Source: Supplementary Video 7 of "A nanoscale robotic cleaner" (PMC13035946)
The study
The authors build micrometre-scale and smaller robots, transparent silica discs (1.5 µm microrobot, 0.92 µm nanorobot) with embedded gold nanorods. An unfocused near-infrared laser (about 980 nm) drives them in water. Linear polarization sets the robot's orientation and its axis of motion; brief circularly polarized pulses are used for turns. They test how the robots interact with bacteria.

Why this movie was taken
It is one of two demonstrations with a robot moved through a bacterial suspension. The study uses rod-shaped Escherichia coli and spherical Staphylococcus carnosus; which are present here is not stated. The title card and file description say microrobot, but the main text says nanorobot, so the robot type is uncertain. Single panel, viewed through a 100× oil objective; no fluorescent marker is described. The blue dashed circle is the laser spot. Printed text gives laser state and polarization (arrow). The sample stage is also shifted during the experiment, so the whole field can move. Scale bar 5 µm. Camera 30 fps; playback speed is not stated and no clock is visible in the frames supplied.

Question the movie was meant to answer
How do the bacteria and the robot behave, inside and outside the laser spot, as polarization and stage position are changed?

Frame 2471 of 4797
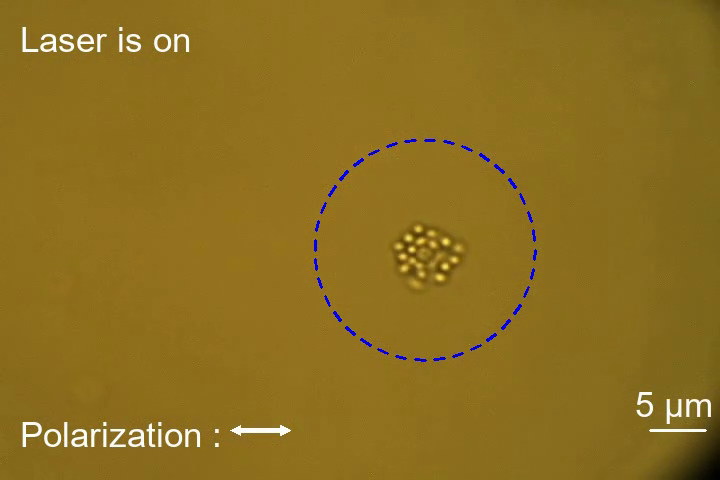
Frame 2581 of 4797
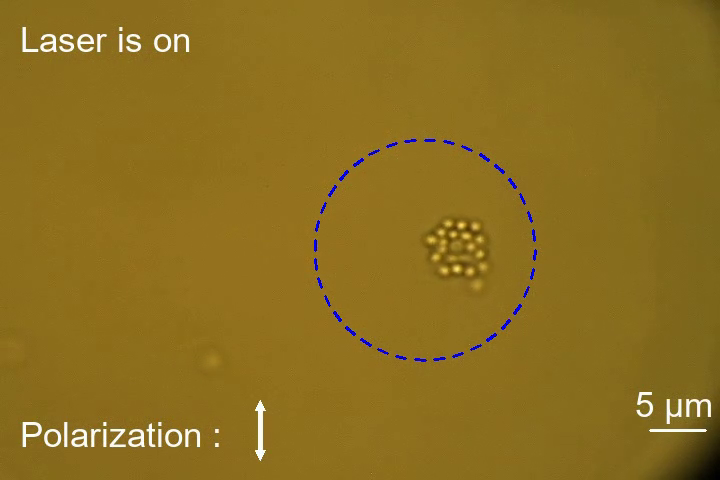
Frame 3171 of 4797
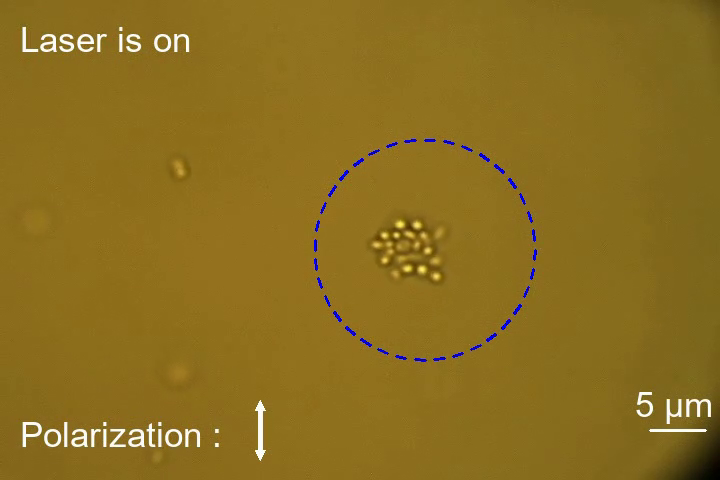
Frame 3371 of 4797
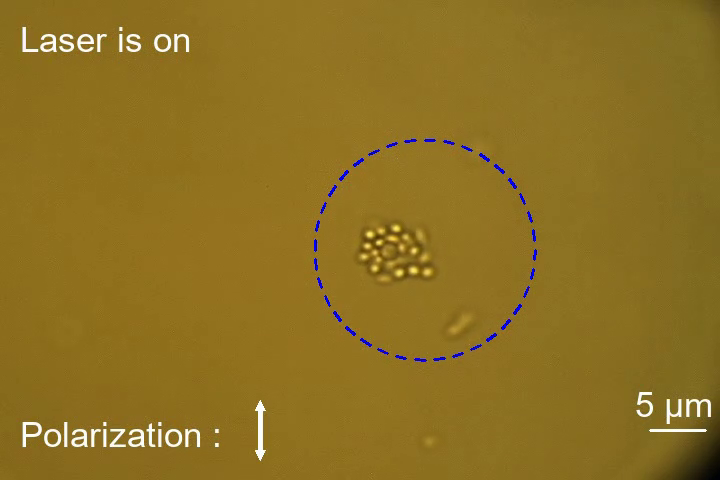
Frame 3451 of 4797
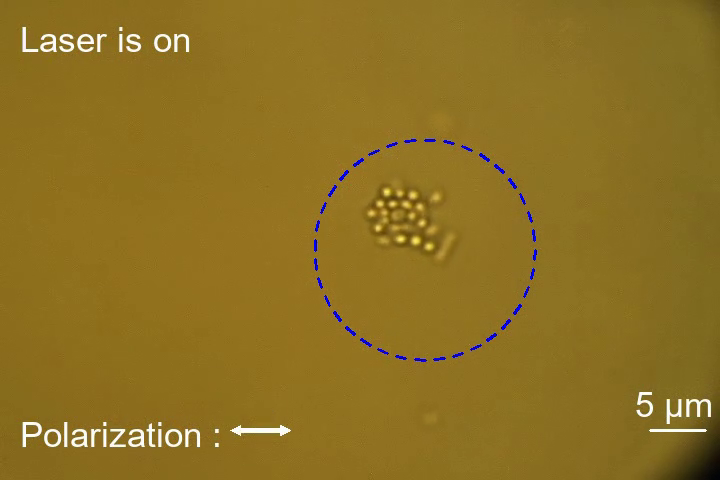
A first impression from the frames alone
The shell makes about a full turn around the robot while the tow heading stays the same. Frames: polarization is unchanged. The elongated body goes from beneath the robot to one flank, over the top and back beneath it (2581, 2776, 2911, 3045), roughly one turn. Free bodies still approach from the same side and fall behind on the other, so the tow never reverses. Inference: if the robot sets the propulsion direction and had turned with its cargo, the heading should have swept round or reversed. The cells therefore seem to circulate around a robot that is not turning. This goes beyond the authors' statement that the robot is locked to the polarization: a locked, apparently non-rotating body would be driving sustained circulation of living cargo. The source could be an asymmetric propulsion or heat-driven flow, with light torque absorbing the reaction, or lopsided drag.

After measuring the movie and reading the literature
Trapped bacteria circle a robot for many turns
Bacteria gathered round a laser-heated disc robot circle it for several turns, mostly in one direction, in three of three movies measured, and in the one movie where the robot's own angle can be read it stays set by the light rather than turning with the bacteria.

The tests that would settle this finding are missing: no robot carries an orientation mark, no tracers show the flow, the light's ellipticity is not measured, and no mirror-image robot was filmed. In the movie in question, the one available readout of the robot's angle goes against a still robot.

The raft's turn itself is real. A rod-like body in the inner layer goes once round the robot clockwise. Registration that ignores the robot's centre gives 335 degrees over the stated frames, four radii agree, and the polarization icon does not change. After frame 1449 the raft makes about 4.3 clockwise turns, following a slow net drift of half a turn the other way. Large rafts turned more than once in 3 of 3 movies measured: this one, Video 5 (nine to ten turns counter-clockwise) and Video 8 (two clockwise). Heading stays leftward on average, but the evidence is weak.

Does the robot turn too? In this movie its small core appears to follow the cells. Light spilling from neighbours could produce that, but I cannot separate the two. Video 5 is clearer. There the disc's internal pattern sits near 85 degrees under vertical polarization and near -10 under horizontal, and is steadier relative to the lab than to the raft in 7 of 8 runs. All four vertical runs are firm; the four horizontal runs are noisier and one contradicts. A pixel-variance test did not discriminate. So circulation round a locked robot is well supported in one of three movies and is an analogy in the others.

The authors already report that cells are not rigidly attached and that the robot ignores their rotation, which they call random Brownian fluctuation. What remains new is direction: 21 of 22 five-second windows after frame 1449 share one sign, and the total is some twenty times what the measured step noise would give (arithmetic mine).

The cause is untested. Rotation is faster near polarization switches in this movie yet continues away from them, so pulses may help but seem insufficient; pulses shorter than the sampling could be missed. Speed does not predict rate. Net sense matches the printed pulse handedness in three of three movies, but early rotation in two is opposite. A heat-driven swirl or residual ellipticity is possible. Nearest other work opened uses structured light or heated films; only three searches were run.

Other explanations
1. Random Brownian rotation (the authors' wording). Against: step variance around the smooth trend gives about 0.007 rad2/s (includes tracking noise), hence about 73 deg rms in 111 s (my arithmetic) against 1541 deg. For: early drift the other way and brief reversals. About 5%.
2. Robot turns with the raft. Against: Video 5, 7 of 8 runs. For: main-movie core, one early H run in Video 5 (R 0.23 lab, 0.59 shell), and the pixel-variance test in Video 5, which did not separate frames (H 29% lab, 31% shell; V 39% lab, 33% shell). About 30% for the main movie, 15% for Video 5.
3. Dragging by robot turns and circular pulses. Against: about one turn or more within one printed polarization in 3 runs (Video 7, 2657-3041; Video 5, 2369-2713 and 3329-3737). For: higher rate near switches in the main movie; pulses shorter than the 8-frame sampling could be missed. About 15% as main cause; probably contributes.
4. Lopsided drag. Against: it should stop once the raft trails (inference); no correlation of speed with rate (Spearman -0.07, p 0.58; velocity data are poor). About 5%.
5. Tracking or editing artefact. Against: two methods and four radii agree; no repeated frames after the title card. Under 3%.

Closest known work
Nearest is the source itself, PMC13035946 (opened in part): it already states raft-robot decoupling. What is left as new is that the raft's rotation is directed and many-turn, not random.
PMC12893283 (opened at passages): driven orbiting particles turn a central target by flow; there structured light drives the orbit and the centre is free.
PMC13381599 (opened at passages): asymmetric thermo-osmotic flow turns single cells on a heated film; no raft round a robot.
Abstract only: PMC12965037 (spinning particle makes a neighbour orbit), PMC7615027 (roll in a hydro-thermophoretic trap), PMC11910605 (earlier plasmonic microrobot). Three searches were run, so absence from print is provisional.

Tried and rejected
Early robot trackers lost the ring or were worse; their totals are not used, and a check replaced them. A check returned nothing and was rerun as a check. A first speck search in Video 5 locked on the scale bar; early icon labels were wrong until cropped.
Measurements against the still-robot reading: main-movie core; Video 5 pixel variance not separating lab from shell; V mean pattern is not a clean 90 deg copy of H (correlation 0.27 at 90, best 0.43 at 60); H run 1377-1473. In run 3793-4250 the speck (-201), outer (-294) and inner (-358) totals disagree. The second harmonic cannot tell 0 from 180 deg.
Video 8 icon labels mix V and circular and were not used; its registration scores are lower (median 0.85).

